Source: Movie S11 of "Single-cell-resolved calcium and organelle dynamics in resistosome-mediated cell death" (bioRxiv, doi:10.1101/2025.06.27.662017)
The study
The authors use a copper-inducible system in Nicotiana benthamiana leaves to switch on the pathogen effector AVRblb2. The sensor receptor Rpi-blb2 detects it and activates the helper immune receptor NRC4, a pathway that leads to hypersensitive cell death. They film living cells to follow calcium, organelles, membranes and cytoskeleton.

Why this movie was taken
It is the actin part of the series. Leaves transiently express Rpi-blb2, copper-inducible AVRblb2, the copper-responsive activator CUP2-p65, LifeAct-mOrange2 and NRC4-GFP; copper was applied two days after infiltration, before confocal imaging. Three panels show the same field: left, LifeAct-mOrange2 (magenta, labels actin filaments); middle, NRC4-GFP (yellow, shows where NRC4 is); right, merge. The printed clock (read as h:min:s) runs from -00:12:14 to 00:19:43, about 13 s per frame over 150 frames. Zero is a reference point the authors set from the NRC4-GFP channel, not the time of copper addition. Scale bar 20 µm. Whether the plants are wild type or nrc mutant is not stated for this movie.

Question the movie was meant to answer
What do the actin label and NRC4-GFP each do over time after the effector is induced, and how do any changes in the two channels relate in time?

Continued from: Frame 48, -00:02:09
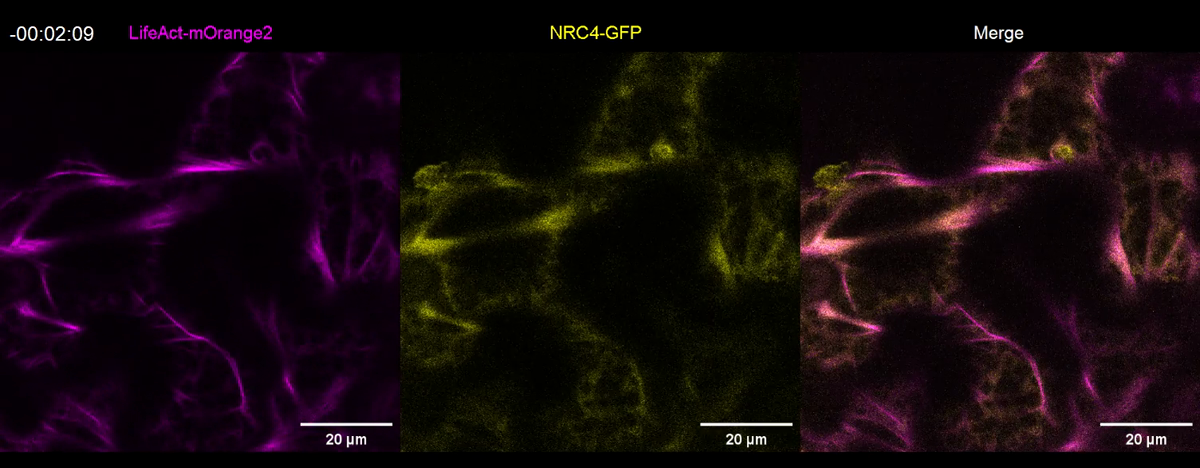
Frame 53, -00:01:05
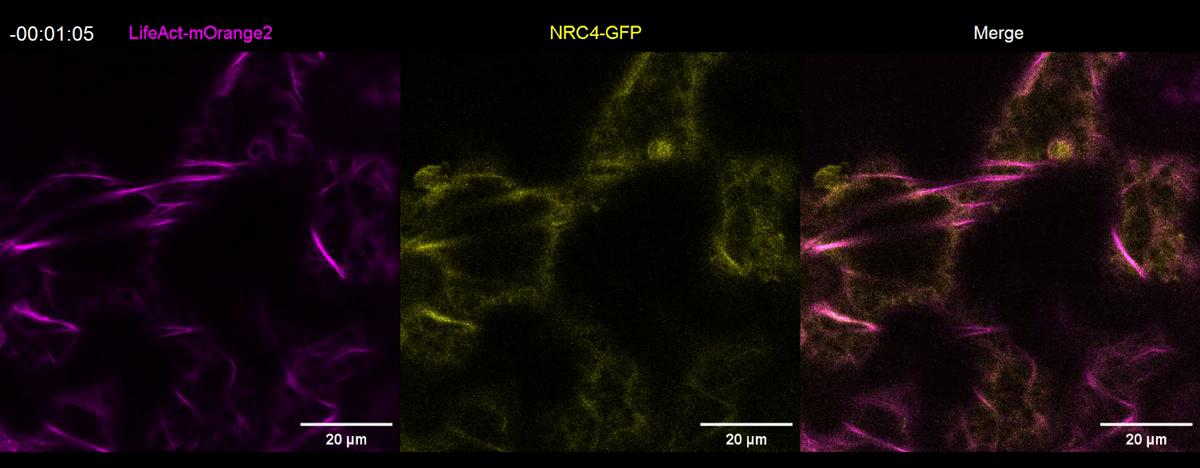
The cell's cytoplasm comes to a halt lobe by lobe while its actin cables are still whole. Until about -01:44 the strands still change every 13 s: the thick diagonal strand loses both labels as pooled cytoplasm drains away, its far end frays into short branches, and the right lobe's wedge sharpens into a thin, bowed bundle beside a mesh around rounded dark gaps. From -01:31 the upper cell and right lobe look almost the same in successive frames, and the diagonal strand joins them by -01:05. The neighbour and the herringbone lobe keep shifting over this minute, so the standstill is local and not a fault of imaging.

The halt therefore comes before visible actin loss, and failure of myosin-driven movement would explain it better than missing tracks. Calcium entering through early resistosomes could stop the motors, but calcium is not imaged here.

NRC4-GFP leaves only a faint line along the right lobe's bright bundle and fills the mesh instead, which argues against actin binding. It is still mostly diffuse, without clear new puncta. The herringbone lobe's edge cable bends sharply at -01:43, then thins, though its far half remains. The round body stays caged in LifeAct.

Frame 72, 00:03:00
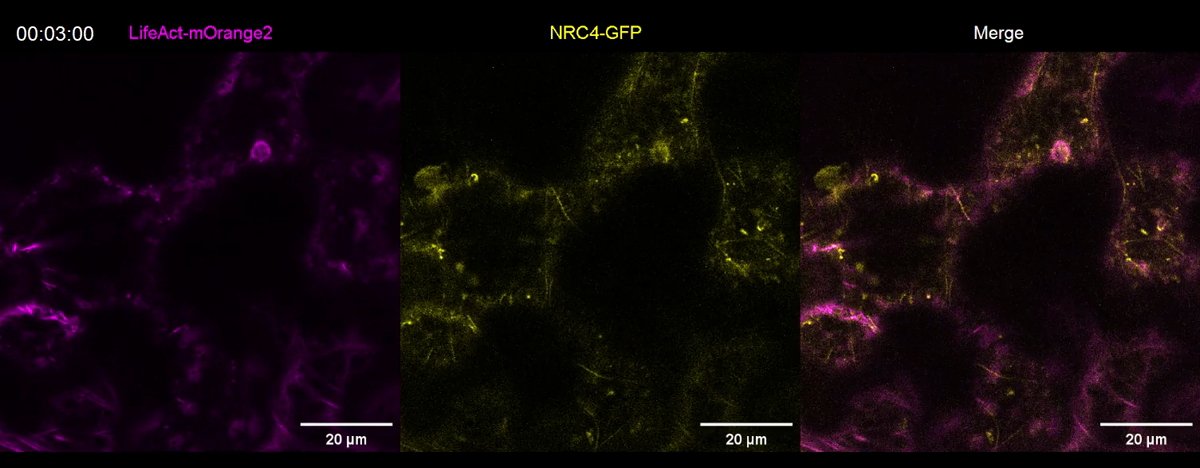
The NRC4-rich lobes lose their actin and reorganise NRC4, both in roughly the same order from lobe to lobe. By about -00:40 these lobes have all nearly stopped moving, with most cables still whole. Cables then break into granular remnants, first in the upper cell and right lobe (-00:39 to 00:00), next in the diagonal strands and the herringbone lobe (by about 01:04). The thick lower-left bundle lasts longest and is only frayed at 03:00.

As the first cables break, a thin NRC4-GFP line without LifeAct strengthens along the right lobe's margin, faint from about -00:52 and clear by 00:00; it could be a filament or membrane seen edge-on. A first bright punctum appears by the upper cell's edge at 00:25, puncta, a small ring and straight filaments are plain there and in the right lobe by 01:04, and the lower lobes follow. So NRC4 begins to redistribute about when actin starts to break, and obvious puncta come later. The puncta fit resistosome clustering. The filaments mostly lack LifeAct; in the study's microtubule movie, similar NRC4 filaments appear just as the microtubule label vanishes, in a similar layout, so former microtubule tracks are possible.

The NRC4-poor neighbour pauses too: its mesh hardly changes from about -00:39 to 02:00, then moves again, perhaps answering a signal from the dying cell. The round body's LifeAct ring tightens by 01:17, then its interior fills by 03:00, as if a barrier had opened.

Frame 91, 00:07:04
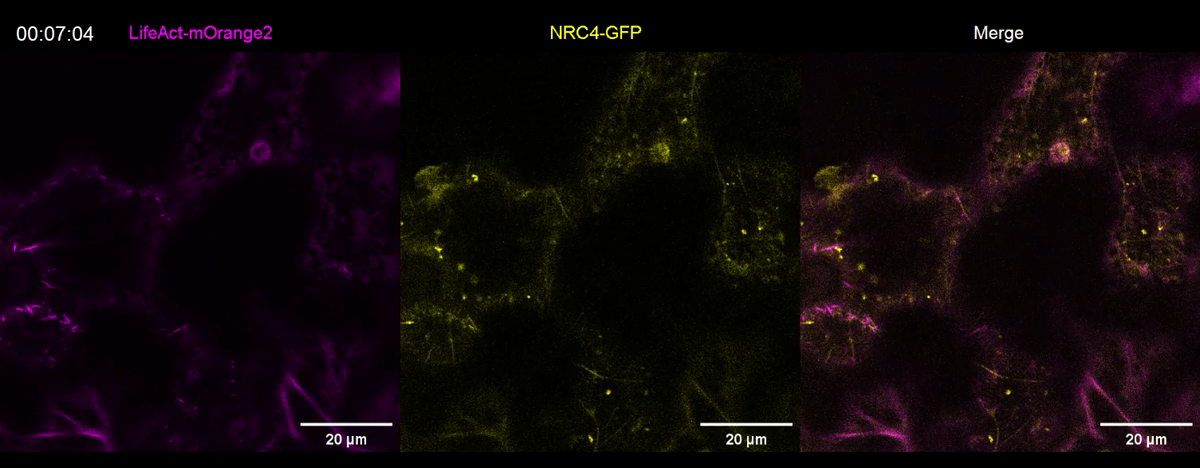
The NRC4-rich cell stays arrested while its last large actin bundle is cut down, whereas its NRC4-poor neighbour leaves its pause and builds cables again. In the lower left lobe, the surviving bundle separates by about 05:47 into short, scattered rods that hardly move, so its earlier survival was only a delay. Severing with no rebuilding would explain this. Over the same minutes, the neighbour's mesh gathers into curved bundles and then thick, straight cables joined in a V. Lasting collapse therefore follows the responding cell rather than imaging stress, although the neighbour's transgene content is unknown.

NRC4-GFP puncta mostly hold their places, as expected of clusters anchored at a membrane or stuck in stalled cytoplasm. The right lobe's small ring compacts, and a punctum in the lower middle brightens. Several NRC4 filaments persist with little LifeAct, while others fade. Total NRC4-GFP in the upper cell holds level until about 05:00, then starts to fall; a late onset points to leakage, quenching or protein loss more than to steady bleaching.

LifeAct dims in the upper cell, where small round gaps become clearer by 07:04, probably swollen vesicles or organelles. The round body's LifeAct filling thins, leaving two round voids inside by 07:04. The cytoplasm still keeps its outline, so rupture is not evident.

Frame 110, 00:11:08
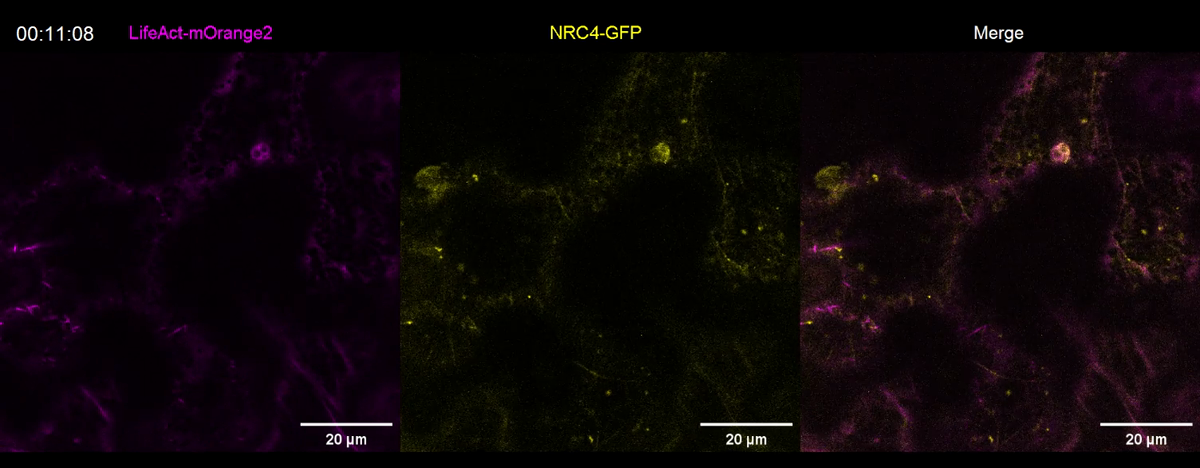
The NRC4-rich cell stays arrested, as though its cytoplasm has set in place, while its NRC4-poor neighbour remains mobile. Over four minutes, the short actin rods in the left lobes and lower strand hardly move or lengthen, which suggests that both motor-driven transport and filament rebuilding have largely stopped. The neighbour unbundles its V of thick cables into parallel, slanting filaments by 09:51 and replaces its lower cables with a short, differently angled one by 11:08. These fade and blur, so disassembly or a focus shift could contribute, but their rearrangement still marks a living cortex.

NRC4-GFP keeps its puncta and the thin filament in the lower strand in place, without a clear new wave of clustering. Its total signal in the upper cell is by 11:08 about 40% below its level at 05:00; leakage, quenching or protein loss are likelier than steady bleaching alone, given the earlier plateau. Round dark voids crowd the cortex of the upper cell and right lobe between the puncta, probably vesicles or swollen organelles displacing cytoplasm. The round body's LifeAct resolves into a frame around two or three round voids, such as starch grains in a plastid might leave. Cell outlines persist, so rupture is still not evident.

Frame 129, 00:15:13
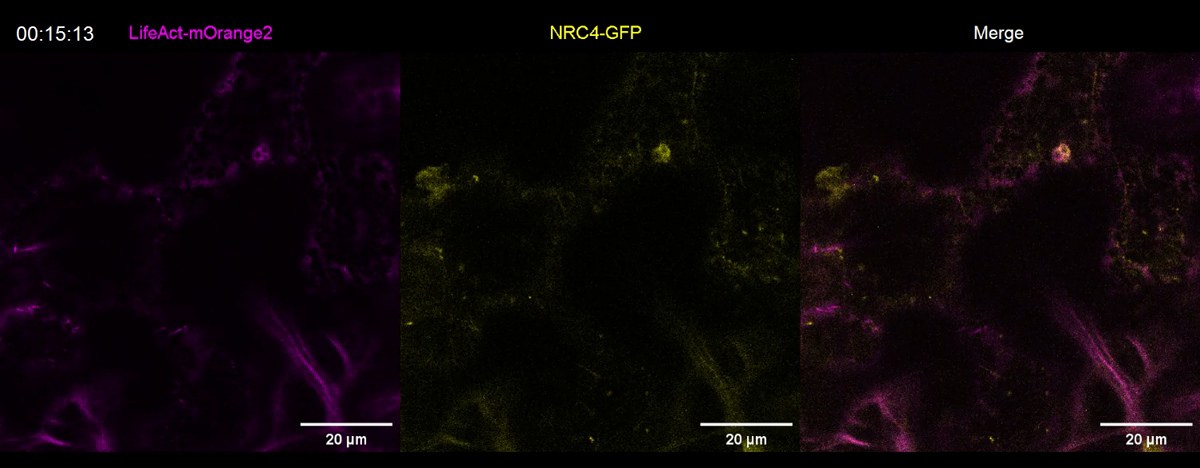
The living neighbour goes back to building thick actin cables and visibly carries cargo, while the NRC4-rich cell shows no recovery. In the neighbour, a kinked bundle strengthens by 11:47, lengthens into one long cable by 13:55, joins a side branch in a broad fork by 14:34, then resolves into parallel cables. A triangular cable network also grows near the lower left. Its earlier fading was therefore reversible, not delayed collapse. Entry into focus may add to the gain, but the repeated changes in branching still require active remodelling.

A bright body about 5 µm wide, poor in LifeAct, appears beside this cable at 14:47, moves about 6 µm along it in 13 s (roughly 0.5 µm/s) and is gone by 15:13. It shows that transport still works here. Its brightness in the NRC4-GFP channel inside an NRC4-poor cell suggests an autofluorescent plastid, and makes the same identity likelier for the arrested cell's round body. Faint, diffuse NRC4-GFP follows the cables without clear puncta, so this cell probably contains some unclustered NRC4, unless LifeAct bleeds through.

In the arrested cell, actin rods stay in place without lengthening. Puncta dim where they sit, and the lower strand's thin NRC4 filament shrinks to a faint remnant, through bleaching or protein loss rather than dispersal. Cell outlines persist, so rupture is not evident.

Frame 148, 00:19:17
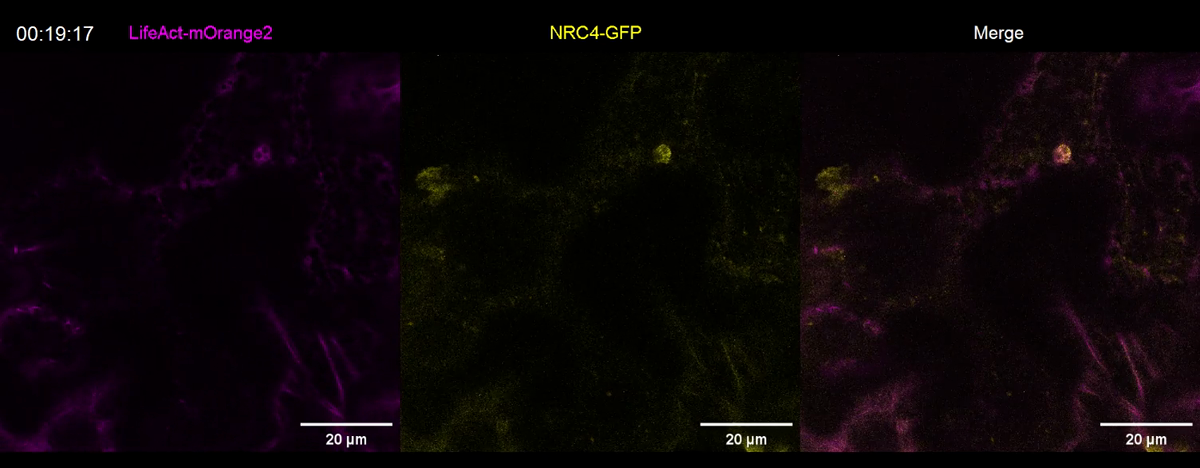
The two cells end the movie in different states: the NRC4-poor neighbour still remodels its cortex, while the NRC4-rich cell shows no actin recovery about 19 minutes after zero. In the neighbour, parallel cables zipper toward one end by 15:51, loosen by 16:30, and form a sharp V with a newly straightened cable by 18:00. One arm kinks by 18:38, as if tension eased, and the V has partly come apart by 19:17. Its triangular network opens into a loop, then blurs. Faint NRC4-GFP lines appear where LifeAct is sharpest, so cytoplasmic sleeving and bleed-through both remain possible.

In the arrested cell, the remaining rods keep their places and gradually dim, and the lower strand's thin NRC4 filament is no longer distinguishable. Puncta fade without clear movement, through bleaching, defocus or protein loss. The round body keeps both signals. Cell outlines remain recognisable, so actin failure and arrest precede any visible rupture, although membrane integrity is not tested here.

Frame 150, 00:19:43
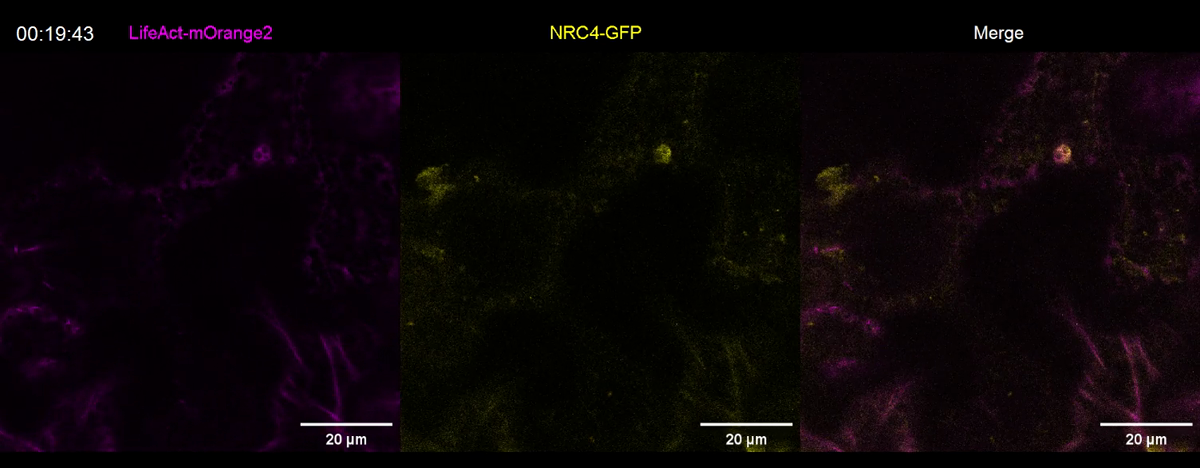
The neighbour is still remodelling its actin in the last 26 s, while the NRC4-rich cell stays arrested. In the neighbour, the kinked cable pulls into a smooth bow that meets an oblique cable at its base by 19:30, then straightens, with its upper end splayed into separate filaments, by 19:43. Near the lower left, the diffuse network narrows into a slanting cable with frayed branches. Changes this fast fit motor-driven sliding and rebundling. Faint NRC4-GFP lines follow these cables from frame to frame, which still does not separate cytoplasmic sleeving from bleed-through.

In the arrested cell, the rods, puncta and round body keep their places, and the outline persists without visible rupture.

Overall, the responding cell first stopped moving (from about -01:31), then broke its cables lobe by lobe (from about -00:39), as NRC4-GFP lines sharpened, with puncta from 00:25 and plain by 01:04. This order supports a link to NRC4 activation but cannot show which causes which; calcium-driven motor failure and severing remain guesses.

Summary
In leaf epidermal cells, a large vacuole confines the cytoplasm to a thin cortex and strands, where actin bundles normally carry streaming and position organelles. From -12:14 to about -01:44, the cells repeatedly bundled, split and rebuilt these cables within tens of seconds (compare -08:35 and -03:39), without general loss. NRC4-GFP stayed mostly diffuse and moved with the cytoplasm, forming lines where it probably lay as a thin sleeve around cables.

The NRC4-rich cell or lobes then changed in steps. Movement stopped from about -01:31 in the upper cell and right lobe, and nearly everywhere in these lobes by -00:40, with most cables still whole. Cables broke first in the upper cell and right lobe (-00:39 to 00:00), then in the other strands and lobes (by about 01:04), and last in the thick lower-left bundle (rods by 05:47). NRC4 formed a thin line from about -00:52, a first bright punctum by 00:25, and plain puncta, a small ring and filaments by 01:04. No actin was rebuilt by 19:43. NRC4-GFP in the upper cell held level until about 05:00, then fell. An NRC4-poor neighbour paused from about -00:39 to 02:00, then remodelled again. Calcium entry through resistosomes could stop motors and trigger severing, but calcium is not imaged. Cell outlines persisted, so arrest and actin failure preceded any visible rupture.

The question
The movie answers this partly. Actin turns over without net loss, then movement halts about a minute before the first cables fragment, and NRC4-GFP changes from diffuse to filamentous and punctate over the next two minutes. In the upper cell and right lobe, cable alignment is half lost by -00:14, about 40 s before the first bright punctum (00:25) and over a minute before puncta are plain (01:04). Both changes reach the lower lobes later, in a similar order. Actin loss therefore precedes obvious puncta but not the first NRC4 change, since a LifeAct-free NRC4 line is already rising from about -00:52. Small early clusters could be missed in the diffuse signal, and zero was itself set from NRC4-GFP. The later frames (03:00 to 19:43) show no actin recovery. Causation remains open: there is no uninduced control, calcium readout or actin perturbation here.

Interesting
1. NRC4-GFP forms thin, straight filaments that mostly lack LifeAct (01:04, 03:00) and later fade. In the study's microtubule movie, similar filaments appear just as the microtubule label vanishes and in a similar layout, so NRC4 may assemble on former microtubule tracks; NRC4 polymers or membrane tubules remain possible. I am confident they appear, but unsure what they are. Oryzalin before induction and a resistosome-defective NRC4 would help separate these.

2. The NRC4-poor neighbour pauses for about two and a half minutes just as its neighbour collapses, then builds cables and moves cargo again (14:47 to 15:00). It may sense a calcium, ROS or mechanical signal yet escape death, perhaps for lack of receptor or effector. I am confident of the survival and fairly confident of the pause, but not of the cause. Imaging calcium in both cells, with per-cell levels of NRC4, Rpi-blb2 and AVRblb2, would test this.

3. The round body excludes LifeAct until after zero, its ring tightens by 01:17, it fills by 03:00, and from about 07:04 round voids stand out inside. This could be a plastid whose envelope fails, letting cytosolic probe in around starch grains; a similar bright body in the NRC4-poor neighbour fits a plastid. My confidence is moderate. Plastid stroma and envelope markers, and controls without LifeAct or GFP, would test it.

